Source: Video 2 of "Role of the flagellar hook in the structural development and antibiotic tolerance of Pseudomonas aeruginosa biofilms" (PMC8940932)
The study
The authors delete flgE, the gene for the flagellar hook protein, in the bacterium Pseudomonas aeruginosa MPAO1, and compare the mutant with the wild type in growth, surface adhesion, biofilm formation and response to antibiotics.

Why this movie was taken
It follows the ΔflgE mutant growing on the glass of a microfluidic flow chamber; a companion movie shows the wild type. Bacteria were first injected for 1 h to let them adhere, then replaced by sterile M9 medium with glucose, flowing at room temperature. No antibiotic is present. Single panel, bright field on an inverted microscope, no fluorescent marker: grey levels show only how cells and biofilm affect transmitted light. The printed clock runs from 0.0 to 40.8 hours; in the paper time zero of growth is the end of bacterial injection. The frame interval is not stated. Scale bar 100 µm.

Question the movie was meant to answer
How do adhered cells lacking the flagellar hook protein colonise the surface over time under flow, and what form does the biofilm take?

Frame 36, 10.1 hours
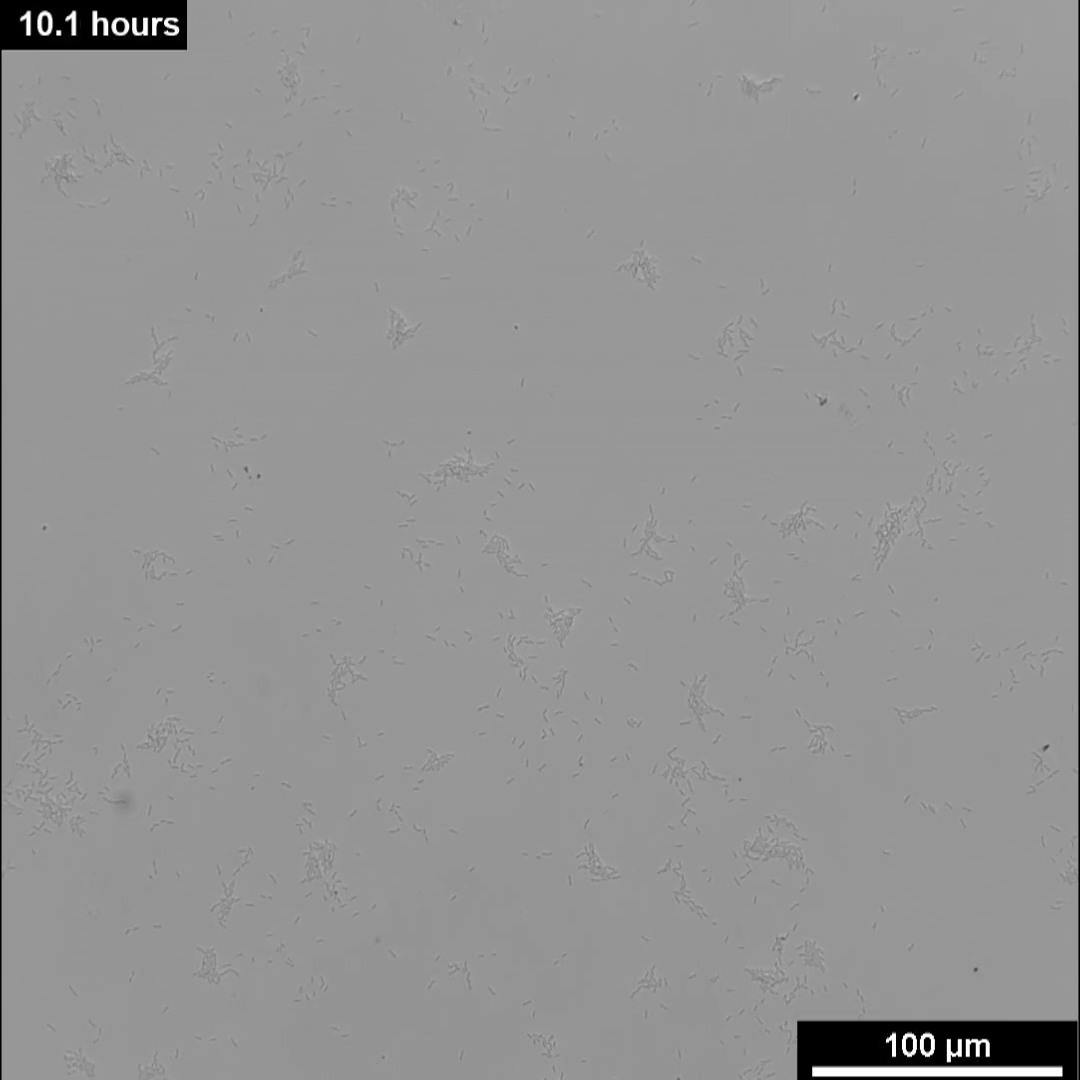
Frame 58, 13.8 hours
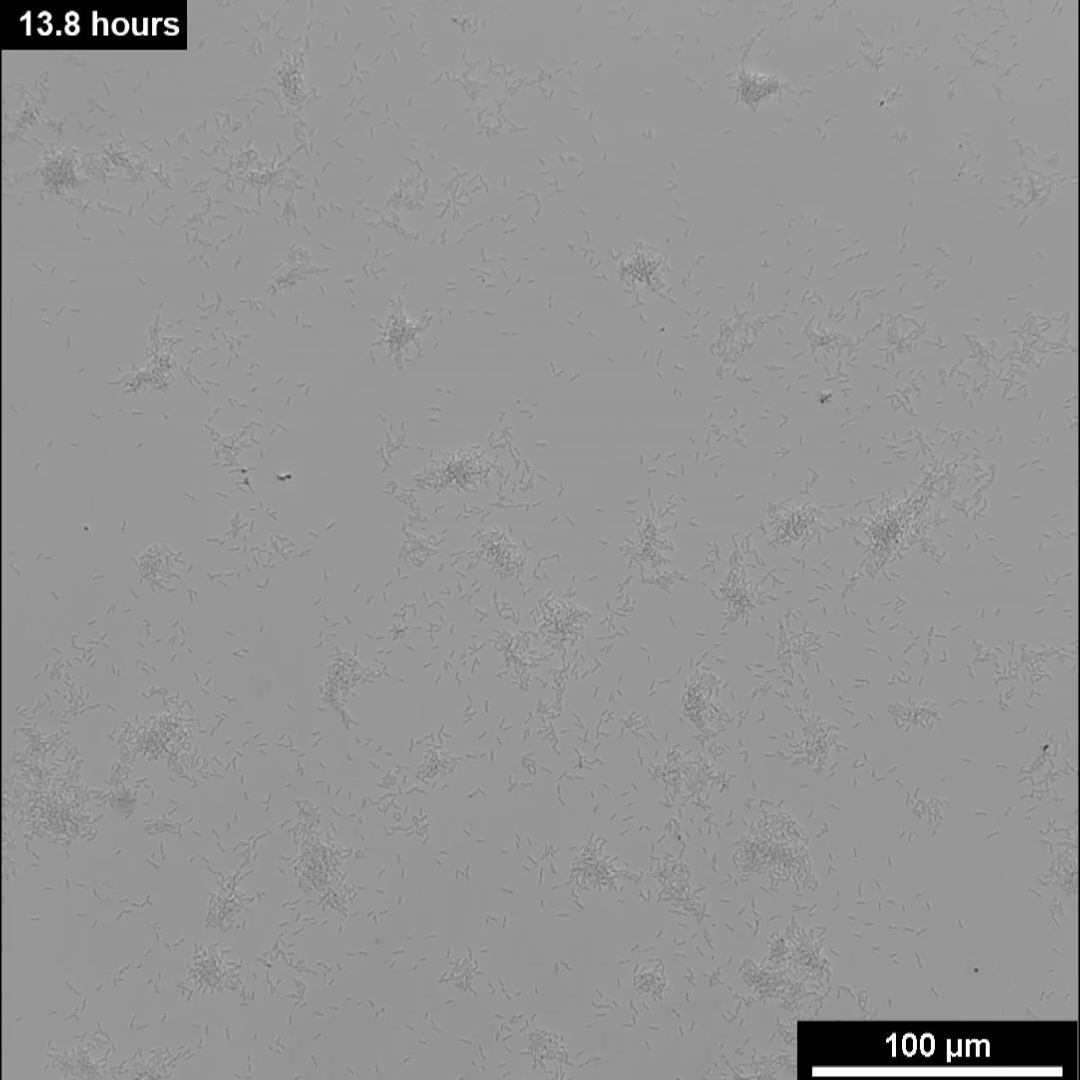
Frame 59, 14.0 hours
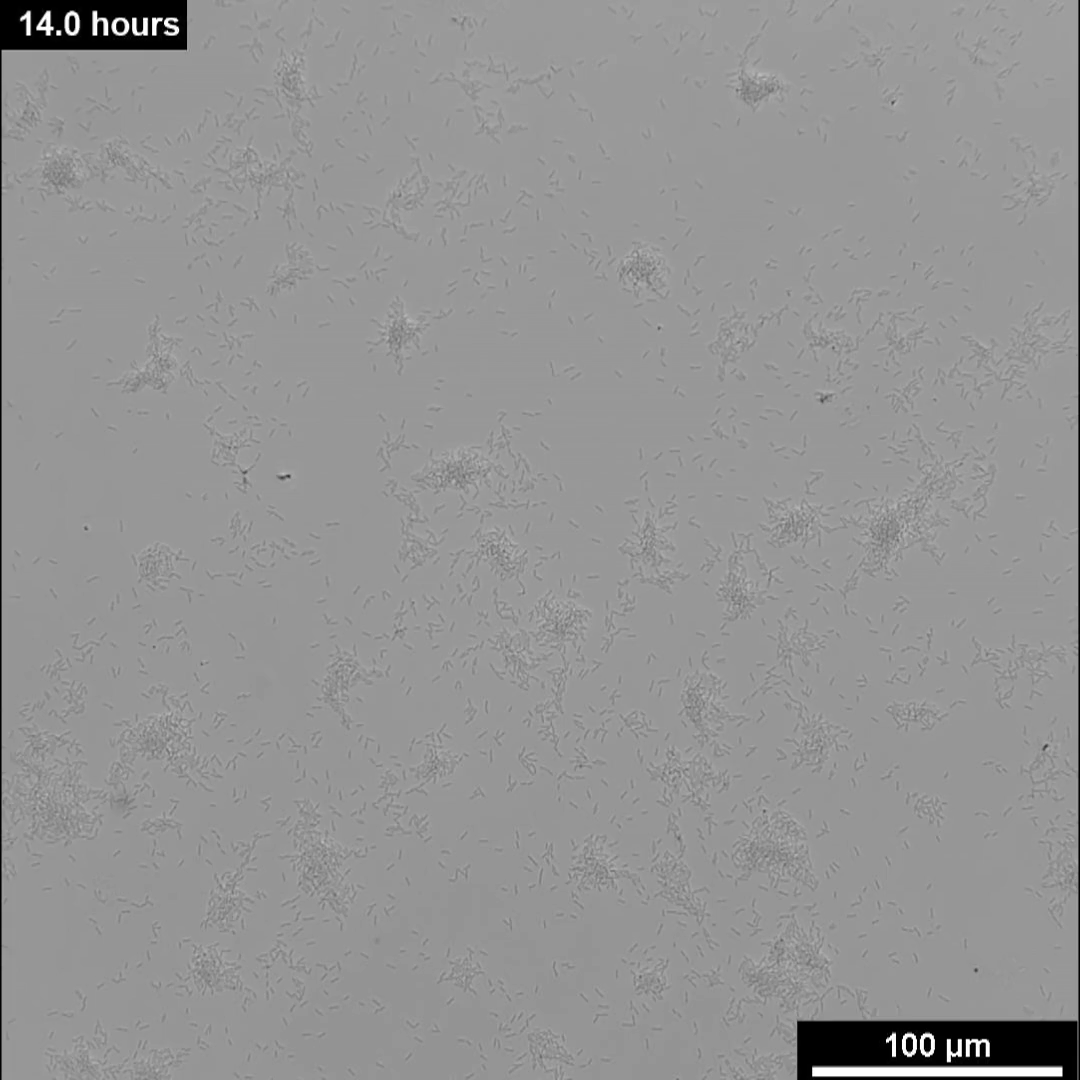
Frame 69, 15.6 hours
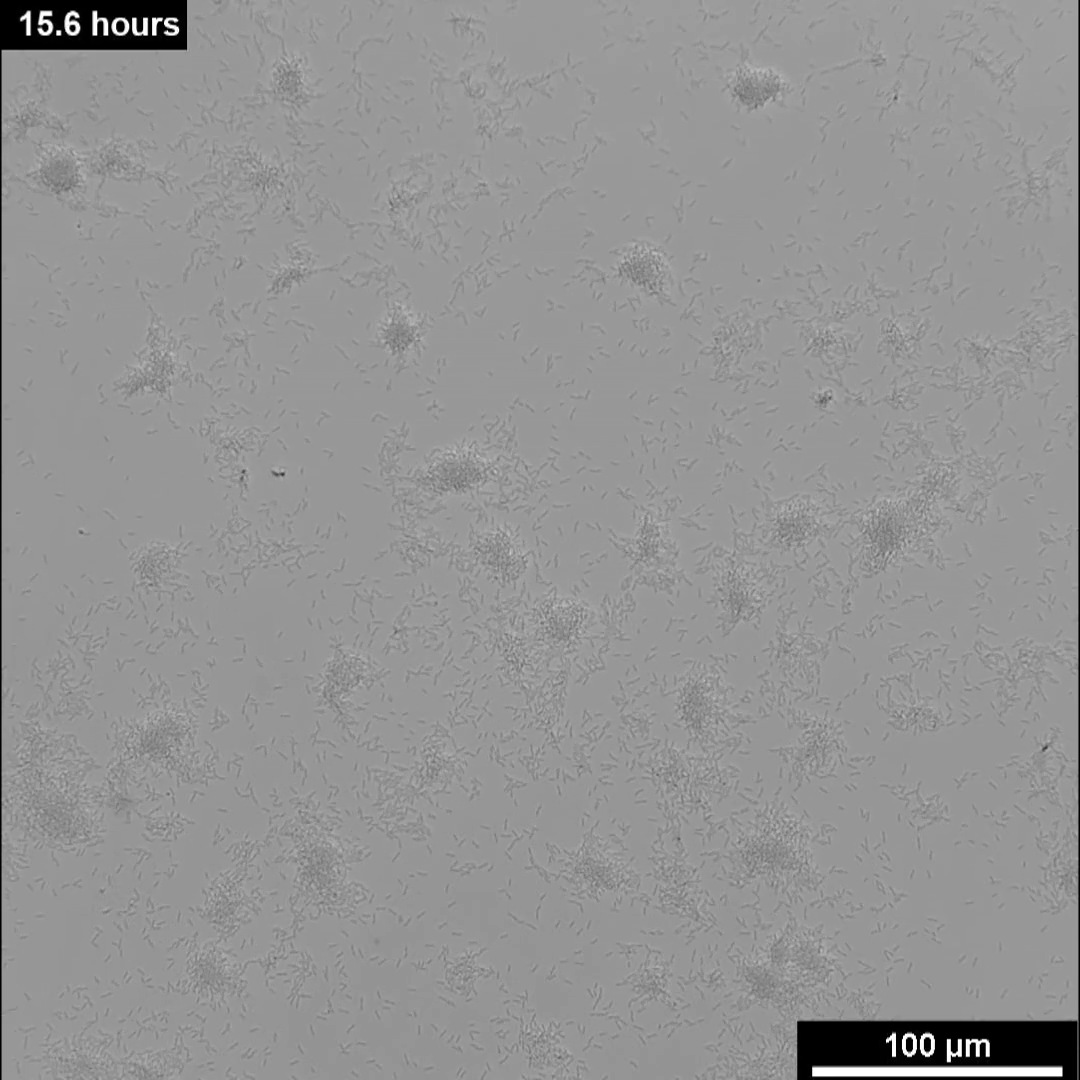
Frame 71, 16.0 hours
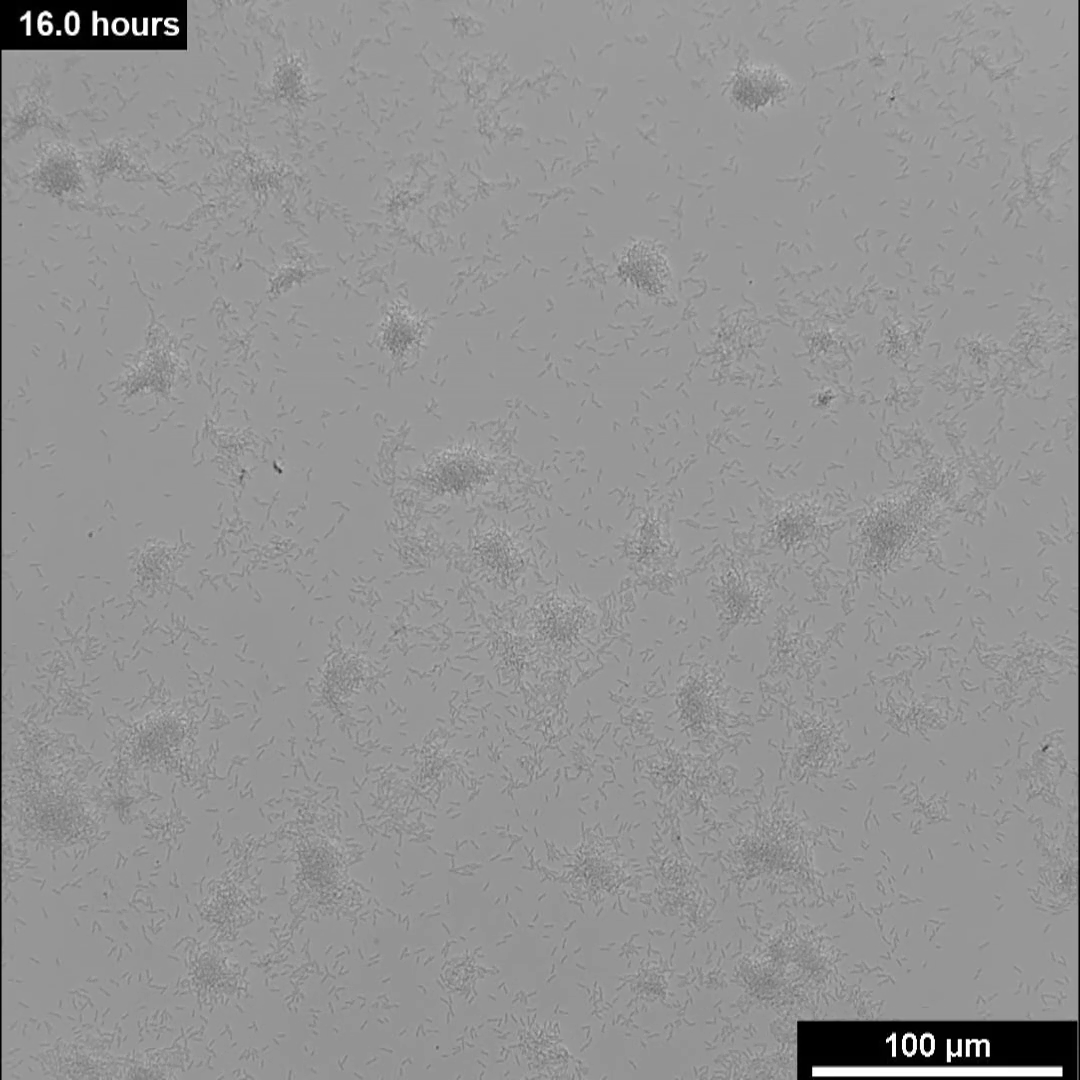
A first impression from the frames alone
Early and late occupants of the glass behave differently: founder clones pile up, later settlers spread as a carpet. Seen: conspicuous mounds at 18.7–20 h lie mostly where clusters were already present at about 10 h. Rods on the glass between them become very dense by 20 h, yet mostly form a flat layer. Established: P. aeruginosa populations can differ in c-di-GMP, pili and Pel/Psl production. Inference: there may be two behavioural states in this mutant (sticky lineages that keep their daughters, and cells that separate and move), or a priority effect in which only the earliest clones have time and space to stack. Simple clone age is the plain alternative. The movie cannot trace lineages.

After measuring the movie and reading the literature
Early clumps become mounds; wandering cells form carpet
In one movie of a hook-less bacterium, all 39 strong mounds at 19 hours stood on or beside clumps already visible at 10 hours, while single wandering rods filled the gaps as a thin layer; how many cells a spot already held explains most of this, and two separate kinds of cell are not shown.

Bacteria lacking the flagellar hook settle on glass as scattered cells and by 19 hours form mounds above a thin layer of rods. The first reader saw that mounds stand where clumps already stood at 10 hours. In this one field that holds for 39 of 39 strong mounds, against 33% of random points; 32 of 39 lie that close to an object attached at 0.3 h, against 17%. The rule is not strict: only about three quarters of early clumps become strong mounds. Drift is negligible and the brightness jump at frame 85 was avoided.

The contrast between early founders and late settlers needs correcting. Loose rods are not simply late: 131 lone rods are present at 5.6 h. Neighbouring founders present from the start leave a tight knot or a scattered group, and 42 isolated founders held from none to about eight cells nearby at 5.6 h. Isolated rods move, with about a third still in place after an hour, while clumps stay.

Is this two kinds of cell, or a head start? The movie cannot show kinship, c-di-GMP or Psl, and the decisive comparison is borderline. Most evidence favours a head start. The number of cells a spot holds predicts its mound (rho 0.71 to 0.89), and packing adds almost nothing at equal number. Spots that kept many daughters early do not grow faster later. History raises prediction only from R2 0.66 to 0.69.

Against this, late patches away from early clumps gained about 30% less darkness than early patches of equal area (43 late against 47 early, p 0.07; two other frame pairs p 0.016 and 0.046). Matching starting darkness weakens it to p 0.03 to 0.19. Patches on and away from early clumps, compared at the same time, did not differ (13 against 43, p 0.49). Equal area need not mean equal cell number. A modest priority effect remains open; it is too small to split mound from carpet alone.

In the other ΔflgE movie one early knot becomes the darkest spot. Two wild-type movies show weaker clumps and no comparable mounds by 23 h, without matched density.

The source paper shows the mounds (Figs 4 and 5) and suggests clonal growth, but does not follow founders. The idea of founders and explorers is published for PAO1 (PMC6615863). What is added is a counted clump-to-mound map in a flagellum-less strain. Mixed-colour founders with a c-di-GMP reporter, compared at equal cell number, would decide.

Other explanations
1. Priority effect (late spots denied time, nutrients or room), about 17%. For: about 30% slower gain of late remote patches at matched area. Against: p values straddle 0.05, fall away when start contrast is matched in two of three comparisons, and vanish between patches compared at the same time; equal area need not mean equal cell number. A 30% slowing could not by itself make mound versus carpet.
2. Inherited sticky and wandering states (c-di-GMP/Psl), about 13% as main cause. For: same-age isolated founders differ widely in cells held (0-8 of 42); small objects on early clumps persist over 1 h better than remote ones (0.69, n=36, against 0.36, n=255), though neighbours can refill the place. Against: retention is not carried forward; no reporter; the paper finds lower pel/psl/cdrA mRNA in ΔflgE biofilms (static 24 h plates).
3. Aggregates landing from the flow, under 5%. Medium was sterile after injection; in the crop followed, clumps build in place from one or few rods. Landing during the unfilmed 0.3-5.6 h cannot be excluded, and 7 of 39 mounds lack a nearby 0.3 h object.
4. Optical artefact: darkness sees only thick layers, which sets the mound threshold; the clumps are resolved directly.

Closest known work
PMC6615863 (Armbruster 2019; opened at passages), the nearest: in PAO1 flow cells, high c-di-GMP cells found microcolonies and low c-di-GMP cells explore; families followed over generations. Same: sticky founders and wandering cells from the first hours, the proposed idea itself. Differs: PAO1 wild type with reporter and lineage tracking; the passages read do not follow founders to mature mounds. What is left as new: a counted clump-to-mound map (39 of 39) in a flagellum-less strain, and a borderline late-patch slowing.
PMC8940932 (source; opened): clonal growth suggested for ΔflgE mounds, not tested.
PMC7314104 (opened at passages): flagellar mutants overproduce Pel and Psl; would favour clumping, but conflicts with Fig. 8.
PMC2705801 (abstract only): microcolony growth is started by a subpopulation of biofilm cells; asks about mutation.
PMC5856753 (abstract only): polar adhesion of rods shapes microcolonies; no mound/carpet split in the abstract.
Psl trails (Zhao 2013): met only as a cited reference.

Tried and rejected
Equal-texture time shift over all patches: early and late darken alike, but early-clone edges contaminate the late set. With distance to early clumps the late remote patches gained less, but texture saturates and darkness bleeds from mounds. Segmented area-matched patches: late lower in four of five size classes, equal in one, p 0.07-0.50 each; pooled permutation test gives p 0.016-0.07 by area and 0.03-0.19 with start contrast. Control: early and late patches both on early clumps do not differ (-0.0015, p 0.68, only 13 late). Near versus remote at 10.1 h: -0.0074, p 0.11, only 4 remote. Clumpiness at equal cell area: one of six tertiles p 0.026 and one p 0.06 in favour of compact groups, while at 5.6 h the low tertile went the other way (looser groups darker, p 0.046). Twitching movies: isolated rods did not persist consistently less than neighbours, so the movement gap is not confirmed there. Lineages cannot be traced: no frames between 0.3 and 5.6 h, and 10 min steps.

